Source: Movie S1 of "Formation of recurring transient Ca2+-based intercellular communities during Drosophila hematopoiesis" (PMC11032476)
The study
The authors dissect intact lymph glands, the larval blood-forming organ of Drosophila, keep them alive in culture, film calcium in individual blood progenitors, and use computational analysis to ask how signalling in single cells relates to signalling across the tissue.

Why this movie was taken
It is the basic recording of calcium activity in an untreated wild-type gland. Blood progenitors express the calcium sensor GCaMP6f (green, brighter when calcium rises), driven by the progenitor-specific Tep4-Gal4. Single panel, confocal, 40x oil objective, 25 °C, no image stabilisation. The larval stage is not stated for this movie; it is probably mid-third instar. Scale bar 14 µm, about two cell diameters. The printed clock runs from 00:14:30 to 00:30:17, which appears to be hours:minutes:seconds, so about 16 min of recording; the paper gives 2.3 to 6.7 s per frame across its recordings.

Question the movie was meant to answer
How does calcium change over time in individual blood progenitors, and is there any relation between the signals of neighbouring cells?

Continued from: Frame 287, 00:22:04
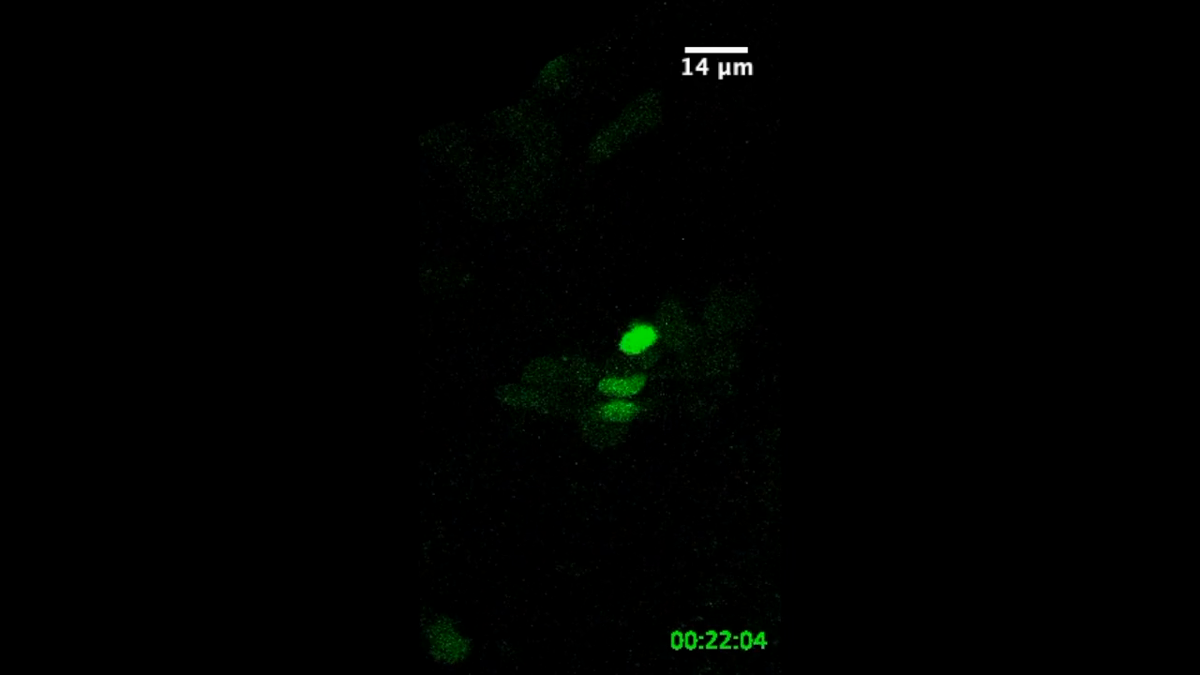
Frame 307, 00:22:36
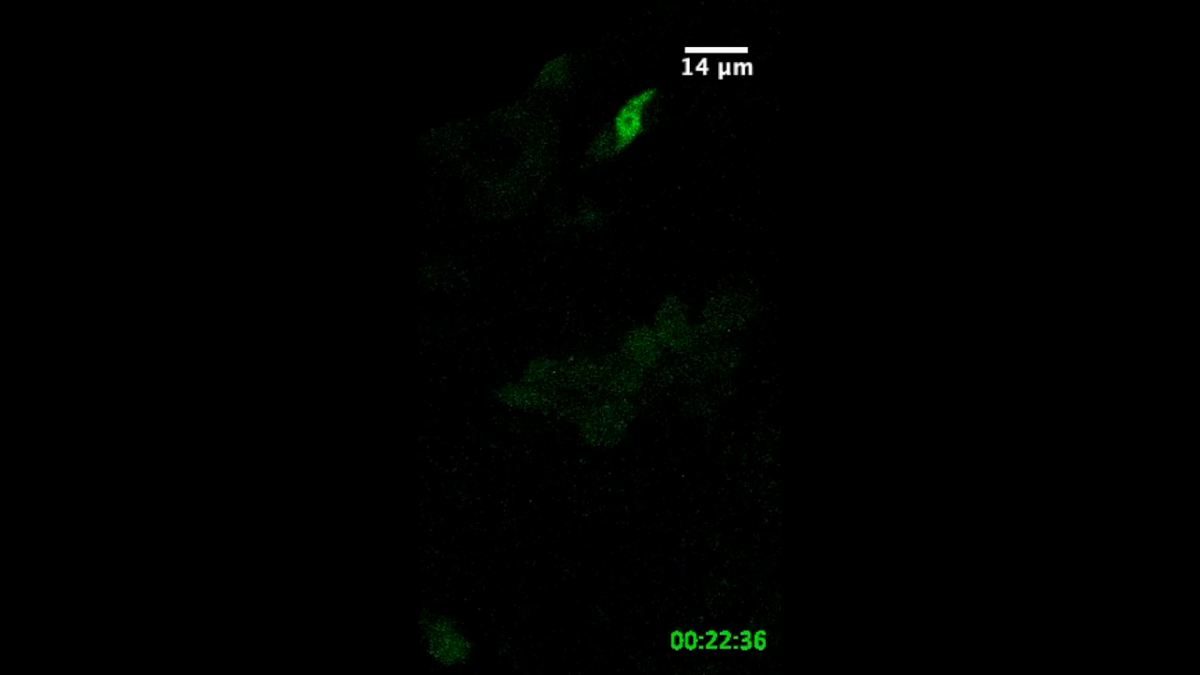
The lower chain is ending, and the last gap between its end and the strongly active site above now fires. The chain's first touching partner is at rest by 22:11, but the crescent-shaped cell stays raised until after 22:24. The very strong signal above it fades by 22:17 to a more moderate level across the rounded outline, as a wedge facing the crescent cell fires sharply. The firm border suggests a separate small cell between two active neighbours, recruited from either side, though partial release within the rounded cell is possible. This in-between tissue fired last, which argues against the chain simply continuing outward.

All are near rest by 22:30. Meanwhile, one part of the distant isolated edge site fires by 22:17 and clears by 22:30 without recruiting its neighbour, so independent firing persists.

The elongated group then fires, rising at 22:30 and stronger by 22:36, in the spindle-shaped progenitor alone; its band-facing neighbour and the outermost cell stay dim, so this time it recruits neither. Its small dark centre is probably the nucleus, with less sensor than the cytoplasm. A faint patch also rises between it and the band, without visible contact.

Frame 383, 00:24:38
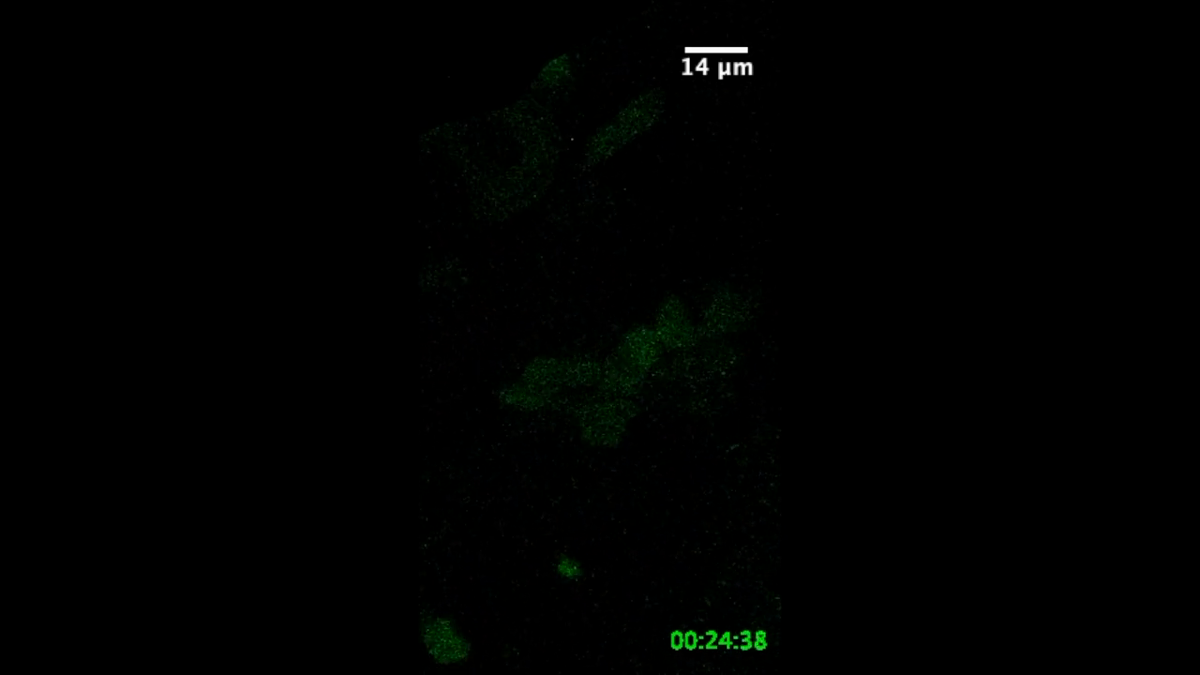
The progenitors pass through another silence and then fire at scattered sites. The elongated group is at rest by 22:56, and by 23:34 its outermost cell fires, the one that fired alone at 19:30; it again leaves the other two at rest.

In the band, the smaller progenitor that overlaps the rounded cell rises by 23:15, becomes very strong at 23:21 and 23:28, and is fading by 23:34 as a separate round progenitor fires. A small mid-band cell fires by 23:40, while the round one is still raised, and the two recover between 23:53 and 24:06. Resting tissue separates all three, so contact relay is not evident.

At the upper edge, the tip is strongly raised from 23:28 to 23:53 and at rest by 23:59. The region beside it starts by 24:06 and is bright by 24:12, so delayed handover to a touching cell is possible, though the tip had already recovered. At the isolated edge site, one cell fires very strongly by 24:06. Its neighbour, which had fired alone at 17:36 and 22:17, joins by 24:12 and brightens to 24:25 as the first fades, fitting contact relay; both clear by 24:38, when only a small profile below the band is active. Local relay and independent firing still coexist.

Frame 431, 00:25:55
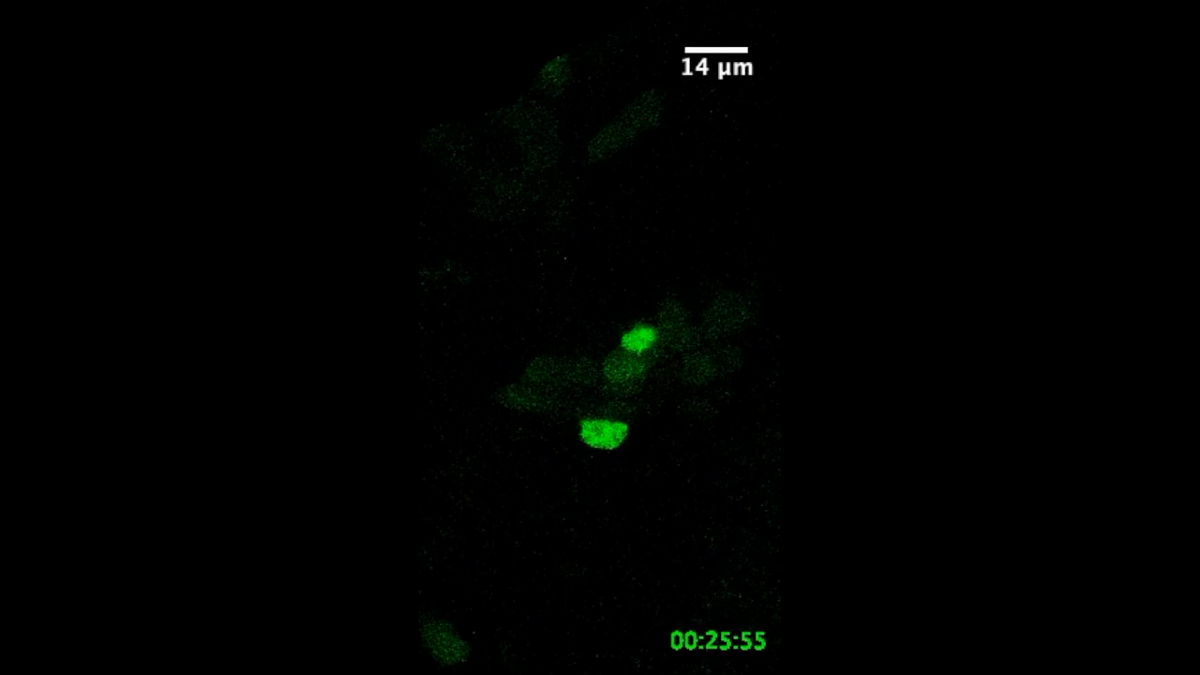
The progenitors leave another band-wide silence, at 24:51, through two staggered sequences that fit local relay. At the band's far end, a narrow wedge-shaped cell fires by 25:03. By 25:16 its signal is weaker but reaches toward the adjoining far-end cell, which is strongly raised by 25:23 as the wedge recovers. In mid-band, the rounded progenitor starts in part of its cytoplasm at 25:10, fills by 25:16 and is near rest by 25:29, when the cell touching it rises; that rise is complete by 25:35. Both sequences fit IP3 or calcium crossing gap junctions and triggering fresh store release.

At 25:55 a strong transient overlaps the upper part of the rounded cell while its partner is still slightly raised. Its outline is that of the second, overlapping progenitor seen at 19:11 and 22:04, so it is probably not the rounded cell re-firing.

Other firing is harder to link. A round progenitor with a darker, probably nuclear, centre is active from 25:35 to 25:48 and near rest by 25:55; the far-end cell, two cell diameters away, was active at the same time, but no active cell touched it. A lower-group cell fires strongly by 25:55, with resting tissue between it and the mid-band cells.

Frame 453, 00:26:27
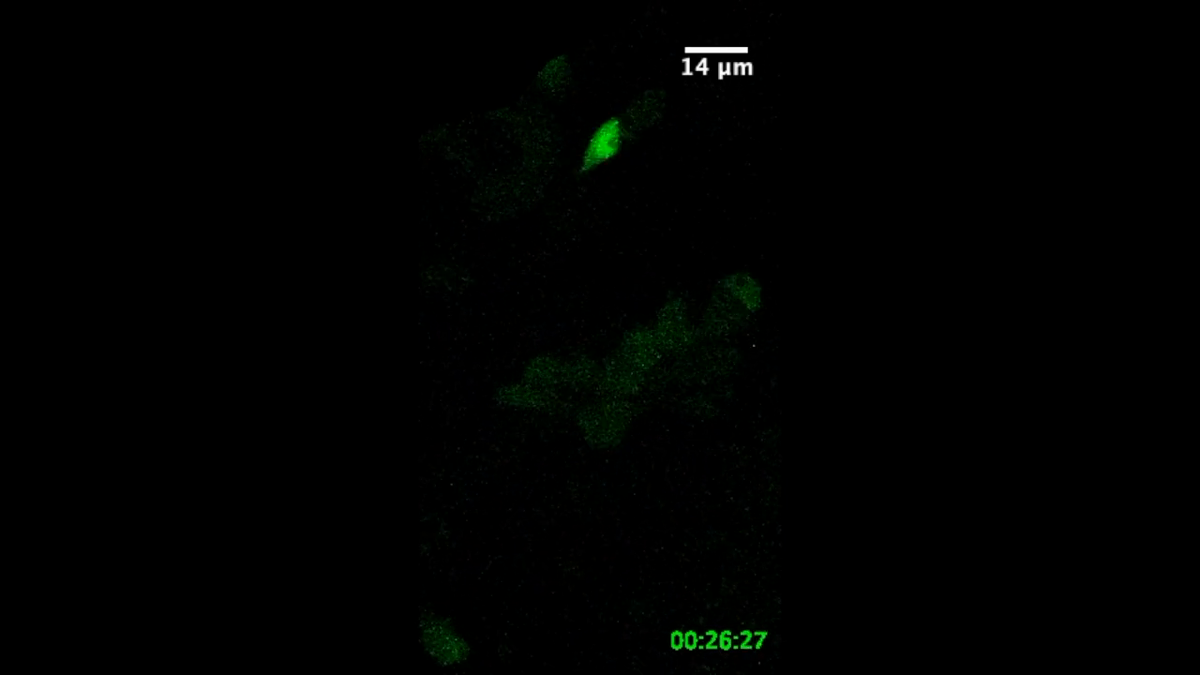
The progenitors finish the mid-band bout at different rates, then fire at two separate sites. The cell overlapping the rounded one stays strongly active at 26:01 while the mid-band cell below it reaches rest, so its calcium did not keep that neighbour raised. A thin strip at the neighbour's lower border rises at 26:01 and dims by 26:08, at the place where a sliver was raised at 15:40 and 20:41. It faces the active lower-group cell across a narrow dim gap, so it could be a sliver of another cell recruited by either side, or local release.

The upper cell is near rest by 26:14. The lower-group cell declines slowly, staying raised for at least 25 s before nearing rest by 26:27; slower pumping or continued entry could explain the difference. Just below the tip of the upper-edge tissue, a confined spot rises by 26:08 and fades by 26:20 without obvious spread.

By 26:27 the band-facing cell of the elongated group fires strongly within about 7 s while the spindle and the outermost cell stay dim, so each of the three has now fired alone. A far-end band profile rises modestly too, over 45 µm away, suggesting coincidence or a shared cue rather than direct relay.

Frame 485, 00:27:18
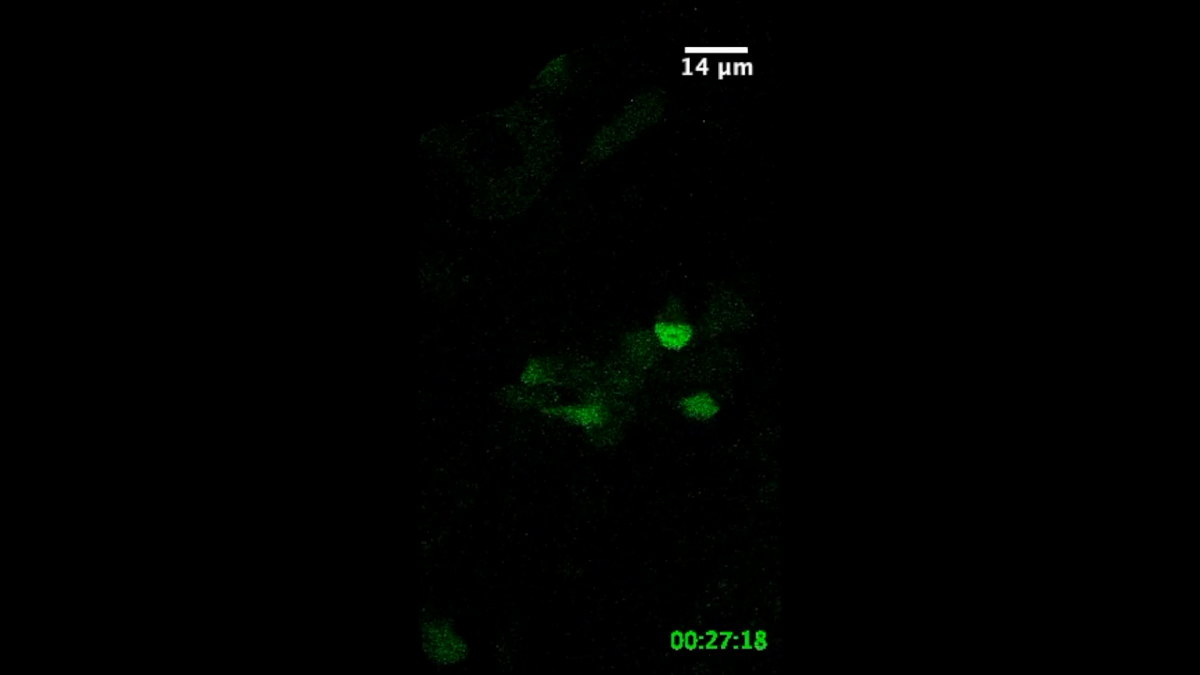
The progenitors fire in several staggered bouts. In the elongated group, the band-facing cell is at rest by 26:46 and the outermost cell rises by 26:52 around a dark, probably nuclear, centre, strengthens by 26:59 and is fading by 27:12. The spindle lies between these two and stays at rest, and the band-facing cell had already recovered, so contact relay is unlikely; independent firing fits better.

In the band, the oval progenitor at the tapered end fires by 26:39 and the crescent-shaped one by 26:46, with resting tissue between them. The crescent is near rest by 26:59 while the oval stays strong, so clearance differs despite similar timing. By 27:12, as the oval reaches rest, the wedge-shaped cell against it is raised, fitting handover to a neighbour.

The narrow progenitor above the lower group fires by 27:05 and fades, and a tapered cell close to it is raised at 27:12 and broader by 27:18, as local relay or an internal release wave would give. An isolated cell just below the band is also raised at 27:12. By 27:18 one cell of the upper pair fires sharply without visibly active neighbours, so contact relay is not evident there.

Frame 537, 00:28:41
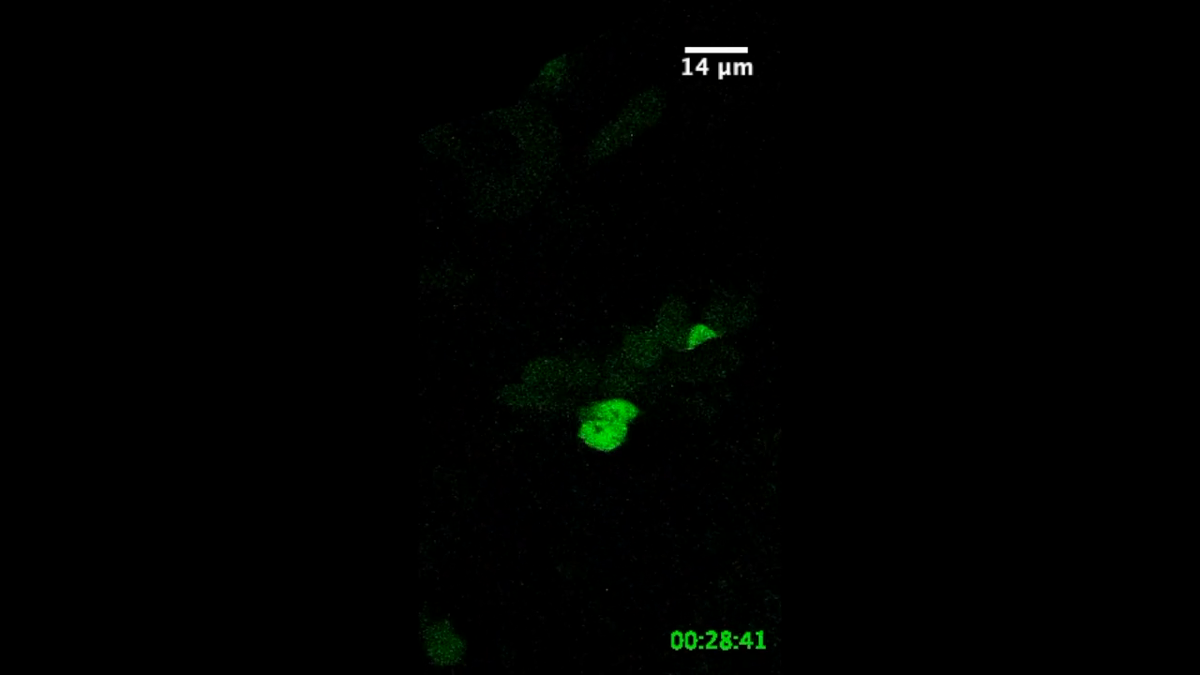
The progenitors now run a three-cell sequence through the band that fits gap-junction relay. The upper-pair cell that fired alone at 27:18 is followed by its pointed partner, intensely active by 27:31 as the first dims, and then by the rounded cell touching the first on the other side, strongly raised by 27:37. By 27:43 the first has brightened to nearly its initial level while the rounded cell dips, and by 27:50 the rounded cell has risen again, as if IP3 or calcium passed back and forth. The rounded cell outlasts the fading pair at 27:56, and all three are at rest by 28:09. Steps of about 6 to 13 s match or exceed the pace of the earlier chain. The tapered lower-group cell and the isolated cell below the band have recovered by 27:44.

At 28:03 a narrow strip at the far end rises; by 28:16 its signal has extended around the far-end cell's base and by 28:28 only that base is faintly raised. A wedge beside it fires by 28:41, so delayed relay or independent firing could explain it. In the lower group the upper cell fires by 28:34 and the lower one by 28:41, the reverse of the 21:32 order, so this pair can probably relay in either direction.

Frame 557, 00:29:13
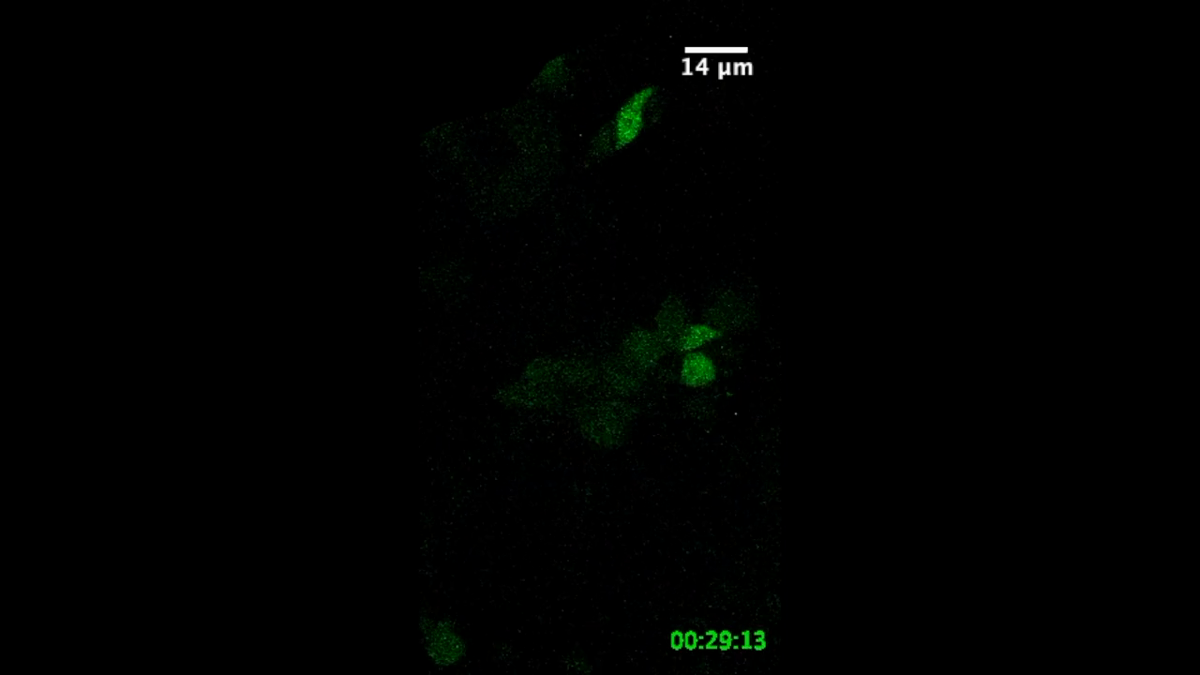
The lower-group pair now shares a second calcium rise and then recovers unequally. The two cells dim to a moderate level by 28:54 and brighten again together by 29:00, most in the lower cell. By 29:07 the upper one is near rest while the lower stays raised behind a sharp border, and both are near rest by 29:13. The shared second rise fits renewed store release exchanged through gap junctions, or a common trigger, but each cell still clears its own calcium.

At the band's far end, the wedge's signal reaches into the adjoining far-end tissue by 28:54 and fades by 29:07, as in relay or a slow internal wave. By 29:13 the wedge has brightened again, and a round progenitor beside it has gone from barely detectable to strongly active. Both rise within about 7 s, so their order is unresolved; rapid coupling or a shared cue is plausible. The spindle-shaped progenitor in the distant elongated group fires in the same interval, its band-facing neighbour still dim, with no visible active link to the band, so this may be coincidence.

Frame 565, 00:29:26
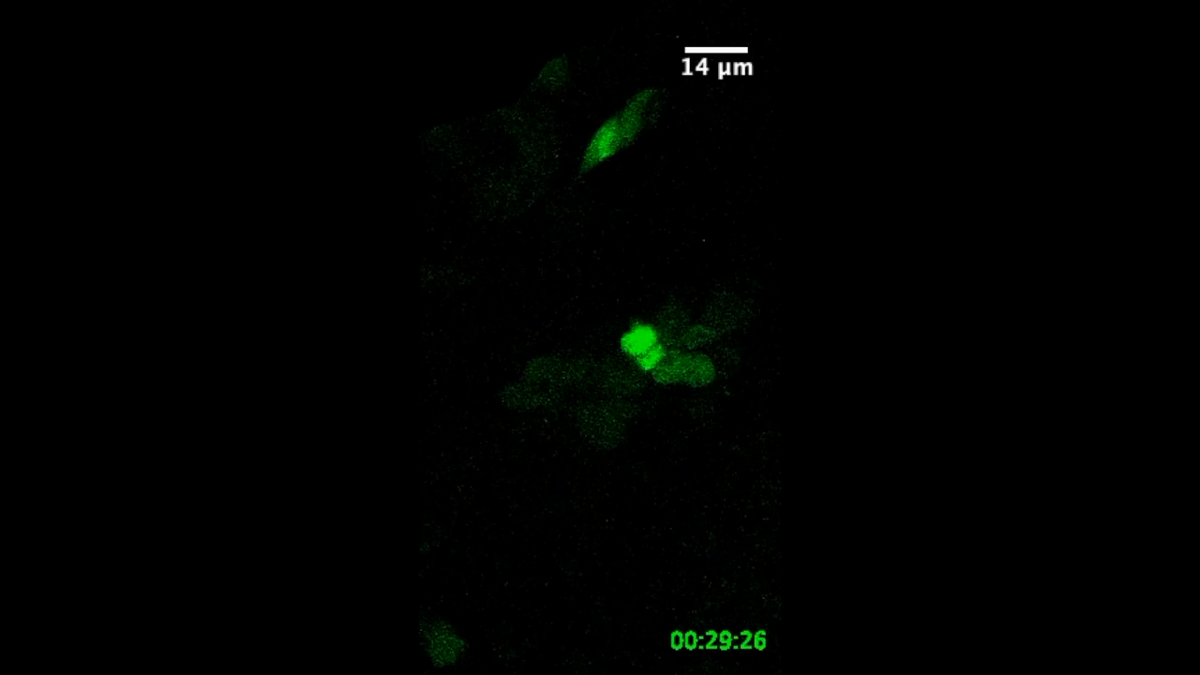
The progenitors now run the fastest multi-cell sequence so far, with peak calcium moving inward along the band. By 29:20 the round cell that fired at 29:13 has dimmed, the cell touching it has risen above it, a small cell beyond is intensely active, and a rounded progenitor past that is rising. By 29:26 the rounded progenitor is the brightest and the small cell and the one before it are declining, so the peak has travelled roughly 17 µm in about 13 s. Gap-junction passage of IP3 or calcium, renewed by each cell's own store release, fits well. The three followers all rose within one frame interval, however, so their exact order is unresolved and a shared trigger remains possible. The wedge fades without recruiting the far-end cells.

In the elongated group, the band-facing progenitor joins the spindle by 29:20 and stays strong at 29:26 as the spindle dims. The spindle led here and at 14:36, whereas the band-facing cell led at 16:25 and 20:28, so the pair can probably relay in either direction. The outermost cell again stays at rest.

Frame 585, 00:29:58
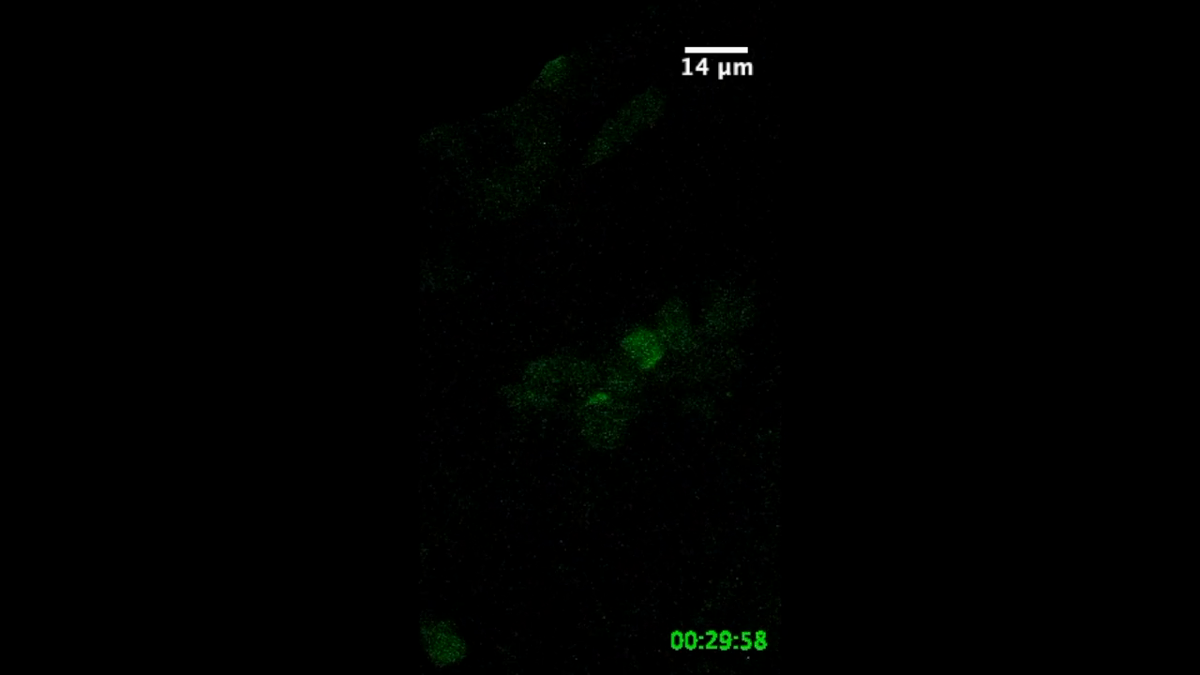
The progenitors end the inward sequence at unequal rates, and its last member releases calcium a second time. The outer round cell and its touching neighbour hold a declining signal to 29:45 and are at rest by 29:52. The rounded progenitor and the small cell against it dim until about 29:45; by 29:52 the rounded one has brightened again by nearly half, while the small cell mostly holds its level, and both fall to a modest level by 29:58. Because the outer cells were almost recovered by then, the rebound probably comes from renewed store release within the rounded progenitor, although a signal from its small neighbour or a common trigger is possible. The wave does not visibly recruit the band cells farther inward.

By 29:58 a small sliver at the upper border of the lower group has risen from rest. About a cell diameter of resting tissue separates it from the rounded progenitor, so delayed IP3 spread, local release or independent firing all remain possible. In the elongated group, the band-facing progenitor outlasts the spindle at 29:32, and both are near rest by 29:45.

